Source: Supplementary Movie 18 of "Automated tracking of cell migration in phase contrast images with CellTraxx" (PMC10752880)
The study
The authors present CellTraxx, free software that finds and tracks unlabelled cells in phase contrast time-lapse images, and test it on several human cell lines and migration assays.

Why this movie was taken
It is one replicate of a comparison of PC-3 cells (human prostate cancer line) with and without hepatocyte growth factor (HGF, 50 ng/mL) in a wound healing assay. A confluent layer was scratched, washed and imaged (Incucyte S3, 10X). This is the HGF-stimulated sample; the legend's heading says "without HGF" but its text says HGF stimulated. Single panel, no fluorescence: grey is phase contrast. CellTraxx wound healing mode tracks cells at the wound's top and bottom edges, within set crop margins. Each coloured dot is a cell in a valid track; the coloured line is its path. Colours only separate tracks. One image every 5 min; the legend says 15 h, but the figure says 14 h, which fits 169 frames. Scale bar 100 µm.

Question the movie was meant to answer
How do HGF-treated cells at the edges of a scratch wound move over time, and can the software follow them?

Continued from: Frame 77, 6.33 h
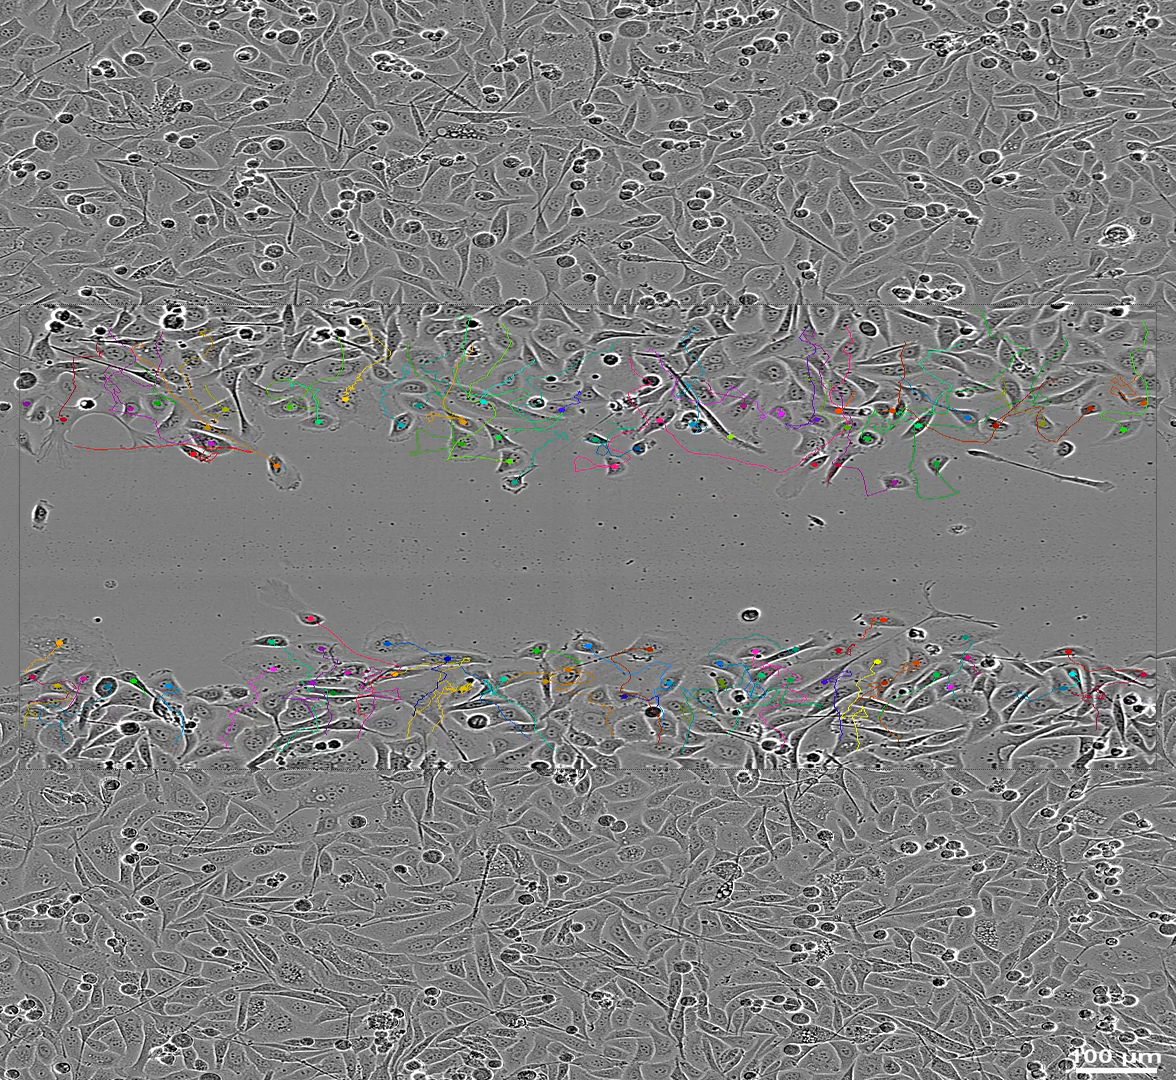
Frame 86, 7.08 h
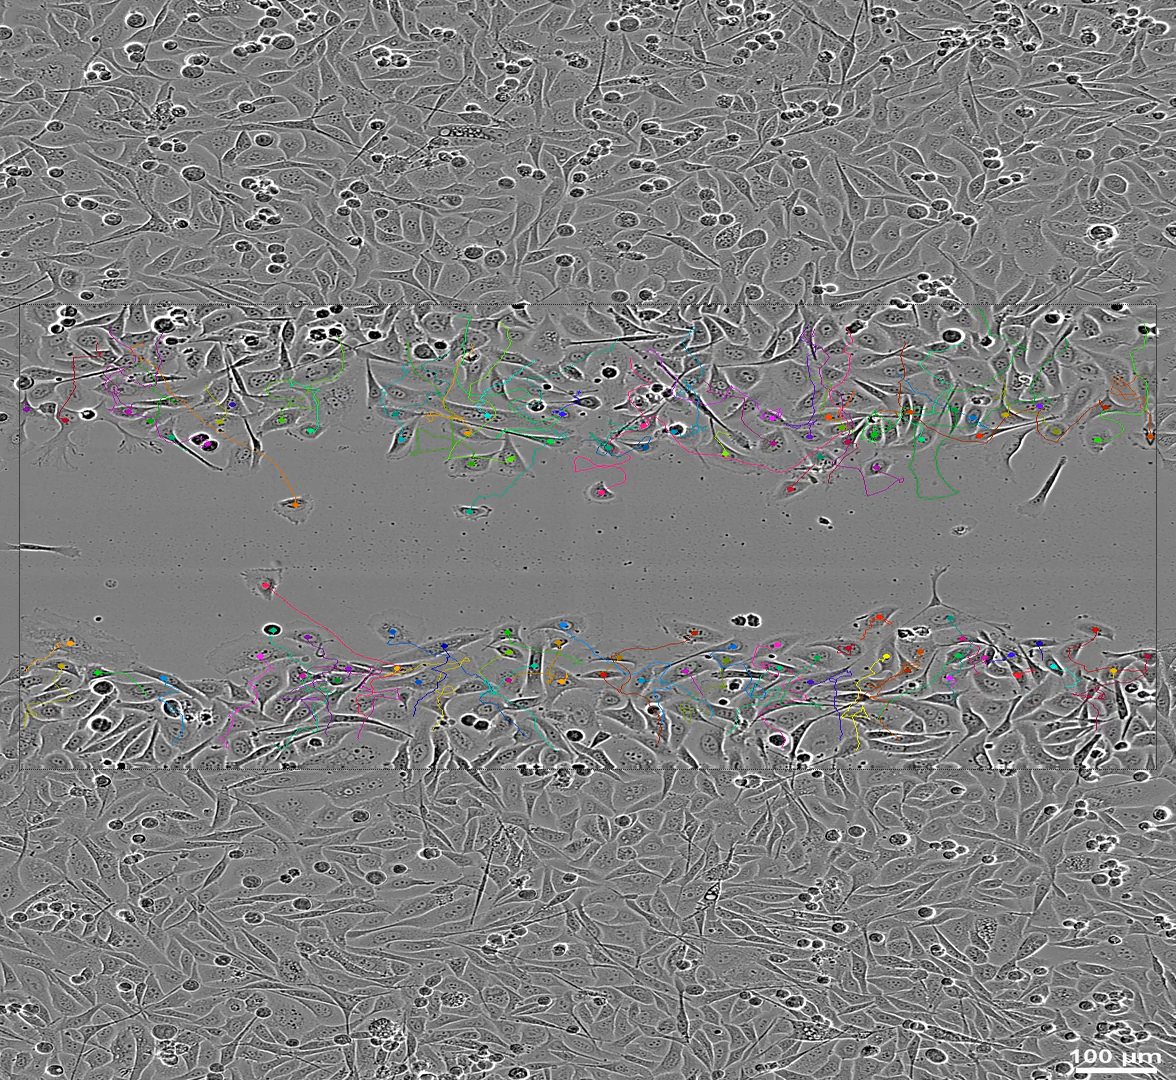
Division now removes the former crescent-shaped cell from the migrating pool and replaces it with two daughters in the gap: its sphere splits between 7.00 and 7.08 h, about 45-50 min after rounding. This confirms mitotic rounding and matches the earlier division's timing. Another cell, at the upper front, rounds up by 6.50 h and appears as a pair of round bodies by 7.08 h, probably daughters. So cells that reach free space still cycle, although mitosis halts their crawling. A new sphere at the lower edge may follow.

The overstretched cell finishes retracting and becomes compact by 6.83 h, then re-extends obliquely, with a broad end facing the gap. Its old front-rear axis apparently collapsed, and a new front formed in another direction.

At the lower edge, a cell body follows its long lamellipodium about 70 µm and detaches, a full protrusion-traction-release cycle. Several upper cells advance 35-60 µm, while another withdraws into the sheet. The gap still fills through individual, reversible excursions.

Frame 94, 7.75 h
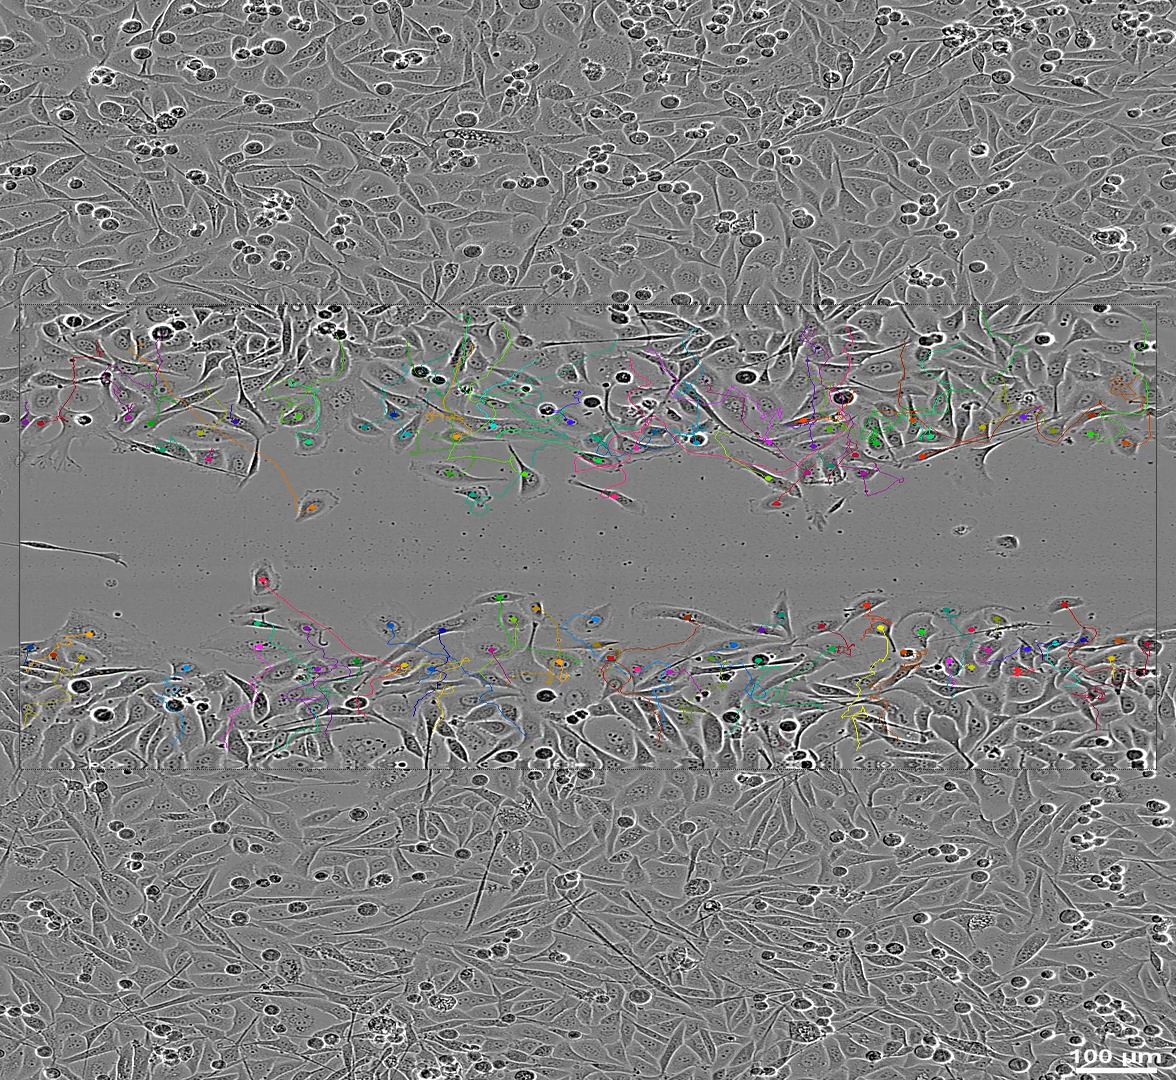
Cells that stopped to divide are returning to the migrating pool. The former crescent-shaped cell's daughters stay round until about 7.3 h, then spread; by 7.75 h one has a pointed protrusion facing the gap. The pair at the upper front also flattens, supporting division there, and the suspected sphere at the lower edge appears to give two elongated cells. Rebuilding adhesions therefore takes well under an hour. Other cells round up in the upper sheet, perhaps for mitosis.

The overstretched cell deepens its excursion into the gap: its front gains roughly 50 µm while its rear pulls in about 110 µm, leaving it compact by 7.75 h. It thus repeats the stretch-and-retract cycle in its new direction. The branched protrusion at the lower edge collapses between 7.17 and 7.33 h without its cell following, probably because its adhesions never supported traction.

Part of the lower front advances about 40 µm, but several isolated cells mostly change shape rather than position, so closure stays patchy.

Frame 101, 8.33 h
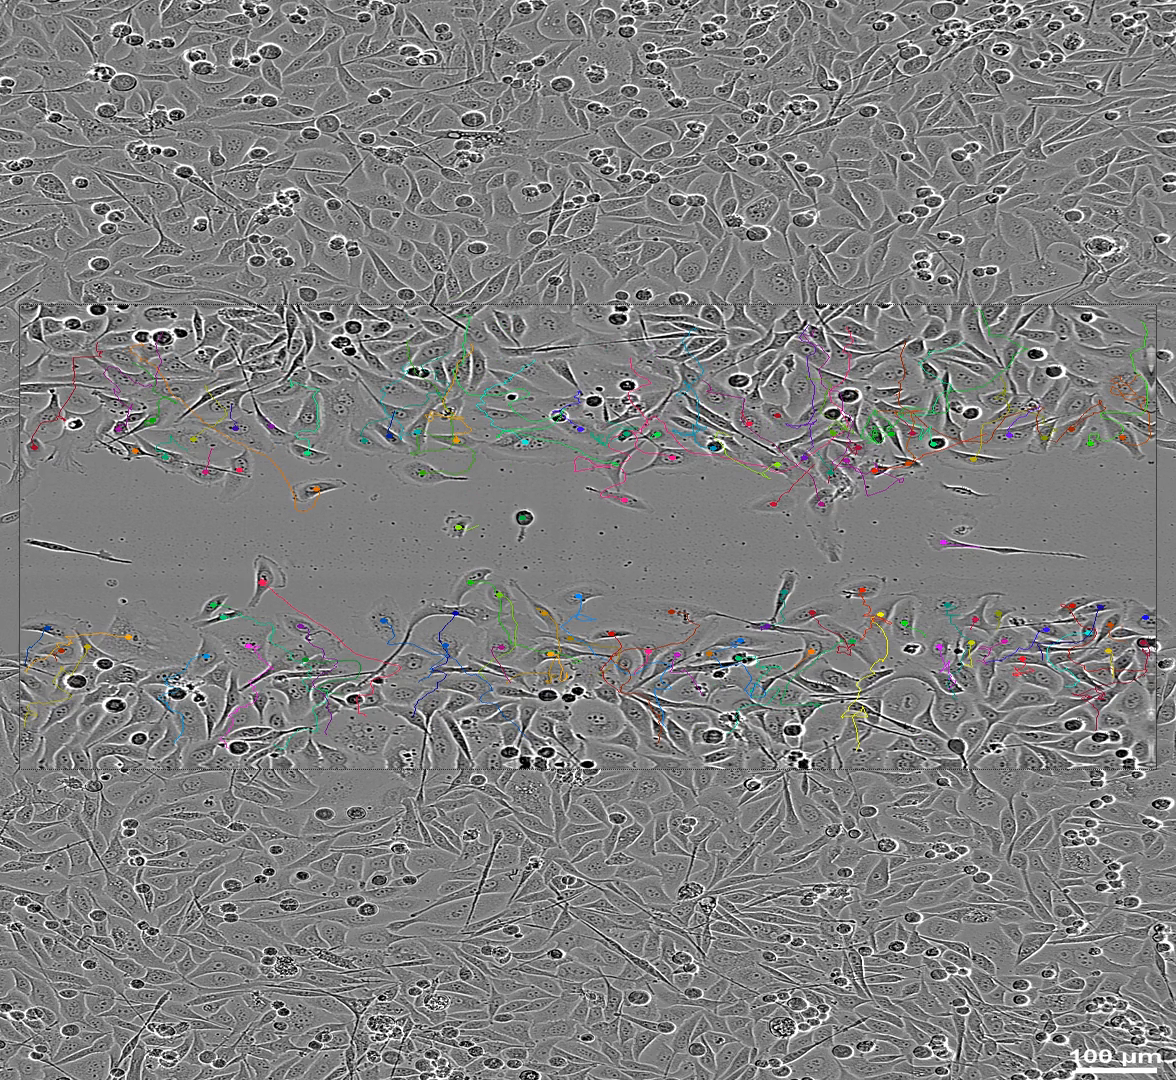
Adhesion and protrusion now reshape a free cell faster than they move it. The formerly overstretched cell, compact and phase-bright at 7.75 h, elongates again within 5-10 min and reaches about 180 µm by 8.33 h, with its two ends moving in opposite directions along the wound. It fans out at one end and keeps a thin process at the other, so competing Rac-rich fronts probably pull on opposed adhesions before one dominates, as in its first stretch.

At the upper front, a ruffled protrusion lengthens by about 40 µm, and its cell body follows. A spindle-shaped cell farther along separates by about 8.00 h and crawls into the gap. Another leaves its neighbours, advances quickly, then rounds up between 8.25 and 8.33 h. A short remnant of its former front stays stuck ahead of it, so rounding was faster than the release of its leading adhesions. Mitotic rounding is plausible, but detachment is not excluded. A few cells in the upper front also round up.

The lower front gains little, so individual departures still outpace closure.

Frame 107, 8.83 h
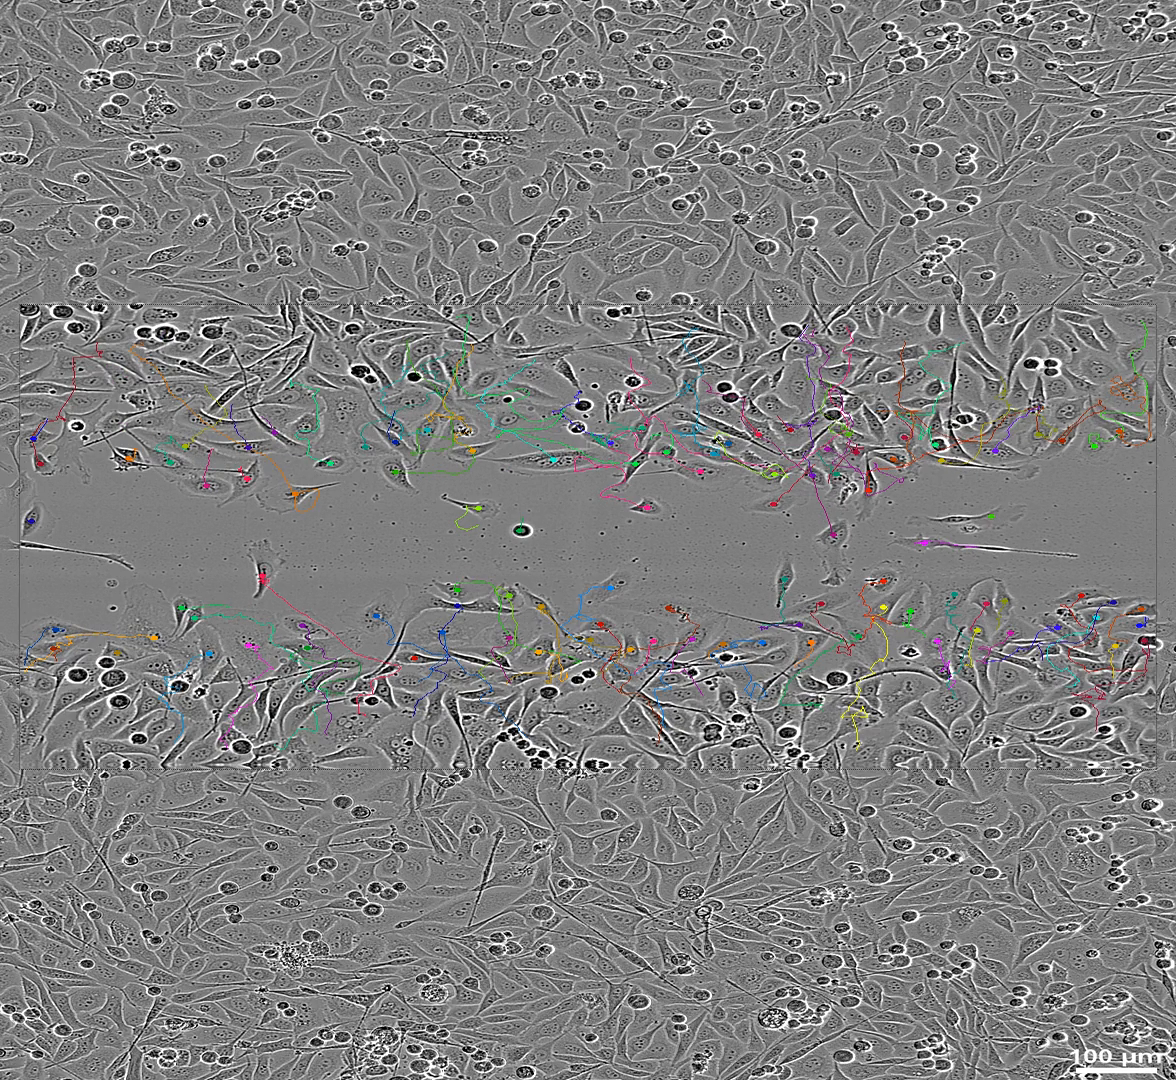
The scratch is now being crossed by single cells with long leading edges, and one nearly links the two margins. The ruffled cell from the upper front shifts its body about 35 µm into the gap while its tip extends about 30 µm, ending close to the leading lower cells. Body and tip now advance together, so its adhesions probably bear traction.

The stretched free cell resolves its competing ends: the fanned end gains about 35-45 µm while the thin one retracts only about 10 µm, reaching roughly 200 µm. One front has probably won, with rear release lagging. The spindle-shaped cell above it about doubles in length and moves some 30 µm deeper.

At the lower edge, another cell pulls free of its tail contact and moves about 20 µm outward. The round cell in the gap stays undivided, so mitosis remains only plausible, while one sphere in the upper sheet becomes a touching pair, probably by division. The margins themselves gain little.

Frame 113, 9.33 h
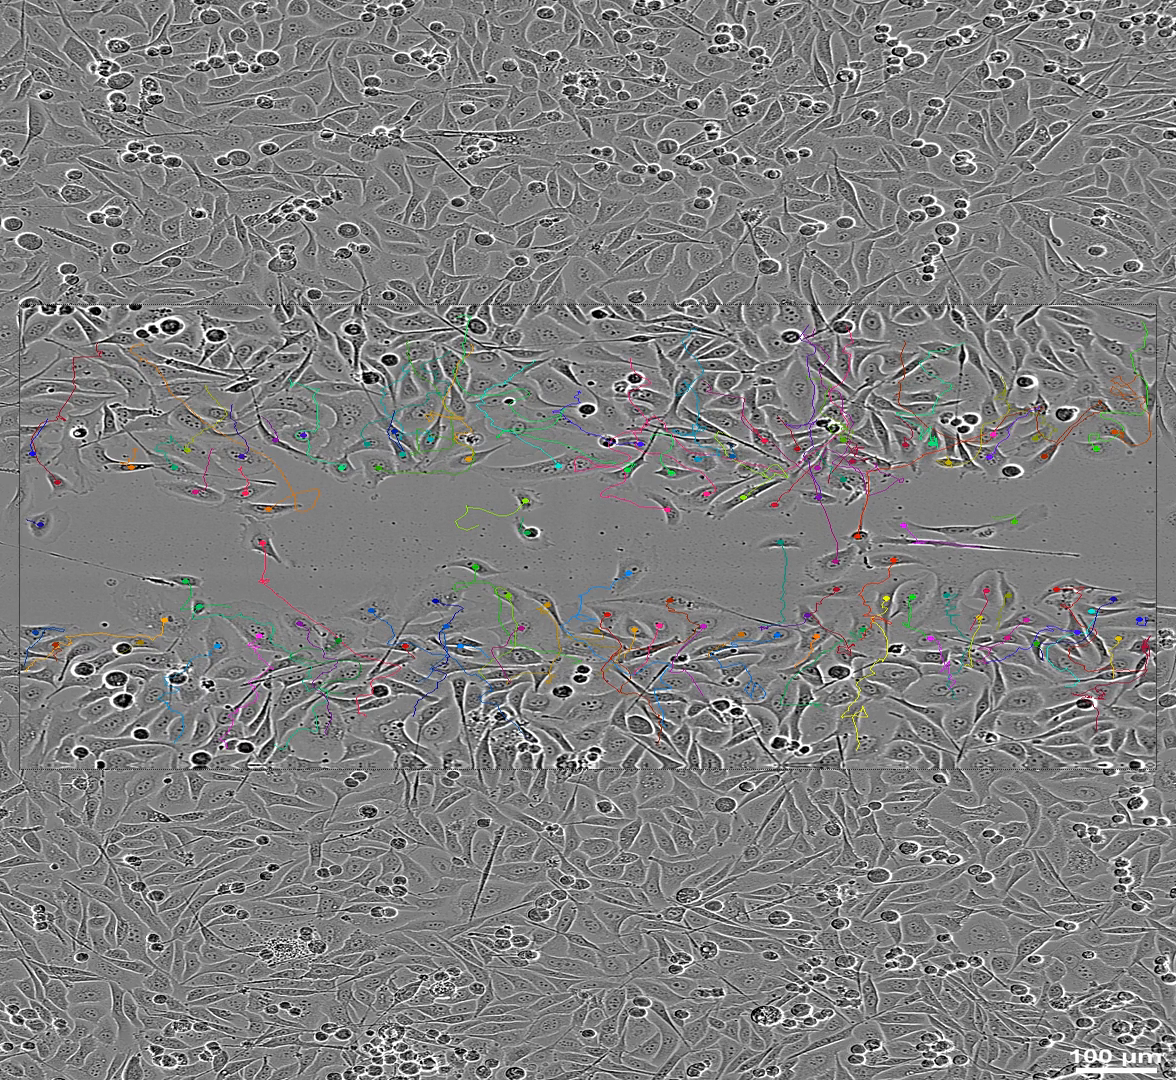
Free cells now cross the gap faster than the margins close it, and they do so in different mechanical states. A cell from the upper front shoots outward about 55 µm as a teardrop with a thin tail, then starts to widen at its front, so traction ahead probably outpaces rear release. From the lower side, a narrow cell retracts its tail by about 9.0 h and spreads into a half-moon with a broad leading edge, gaining about 40 µm before slowing. Another lower cell advances a similar distance and nears a detached upper cell.

The ruffled cell moves another 30 µm but shortens, as its body catches up with its tip. The stretched cell's leading end gains only about 20 µm and narrows, while its thin end stays anchored; it now spans roughly 240 µm, so both sets of adhesions still hold.

The round cell in the gap starts losing its spherical shape near 9.1 h, about 45-50 min after rounding, as a crawling cell arrives beside it. By 9.33 h a flat part with protrusions lies beside and beneath a still-round part. The timing fits a division whose daughters still overlap, although two separate cells are not yet resolved.

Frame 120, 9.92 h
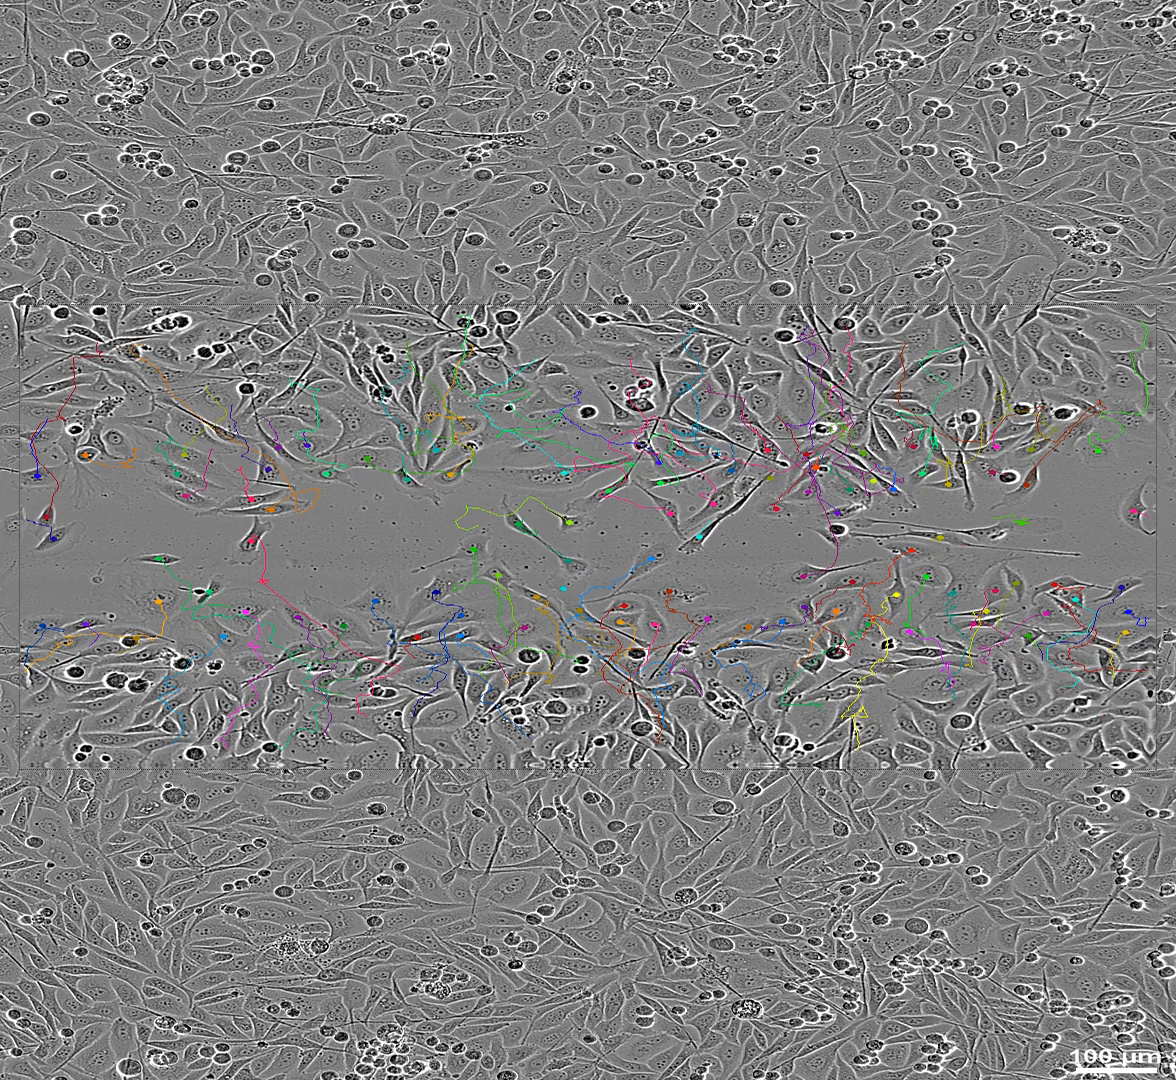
The round cell in the gap proves to have divided. Two daughters lie apart by 9.50 h, the second flattening soon after the first, and they crawl in opposite directions until their bodies are about 70 µm apart at 9.92 h, still joined by a thin bridge. Shape change began about 45-50 min after rounding, as in earlier divisions. The bridge is probably an intercellular bridge awaiting abscission, so daughters resume crawling before they fully separate. Their neighbour crawls about 50 µm sideways and fans out.

The half-moon cell loses its broad leading edge by about 9.5-9.7 h, becomes compact and moves toward the former teardrop cell, which has narrowed obliquely. The teardrop cell then rounds into a phase-bright sphere between 9.75 and 9.83 h as the two meet; contact-induced retraction, loss of adhesion or mitotic entry could each explain it. The stretched cell's narrow leading end creeps about 25 µm farther to the round cell, while its trailing process stays anchored.

Invasion from the upper front continues: a spindle-shaped cell pushes its tip about 50 µm outward, and farther along another sends out a thin process. Near the lower margin, a cell loses its long trailing process, consistent with rear release. The broad fronts gain little.

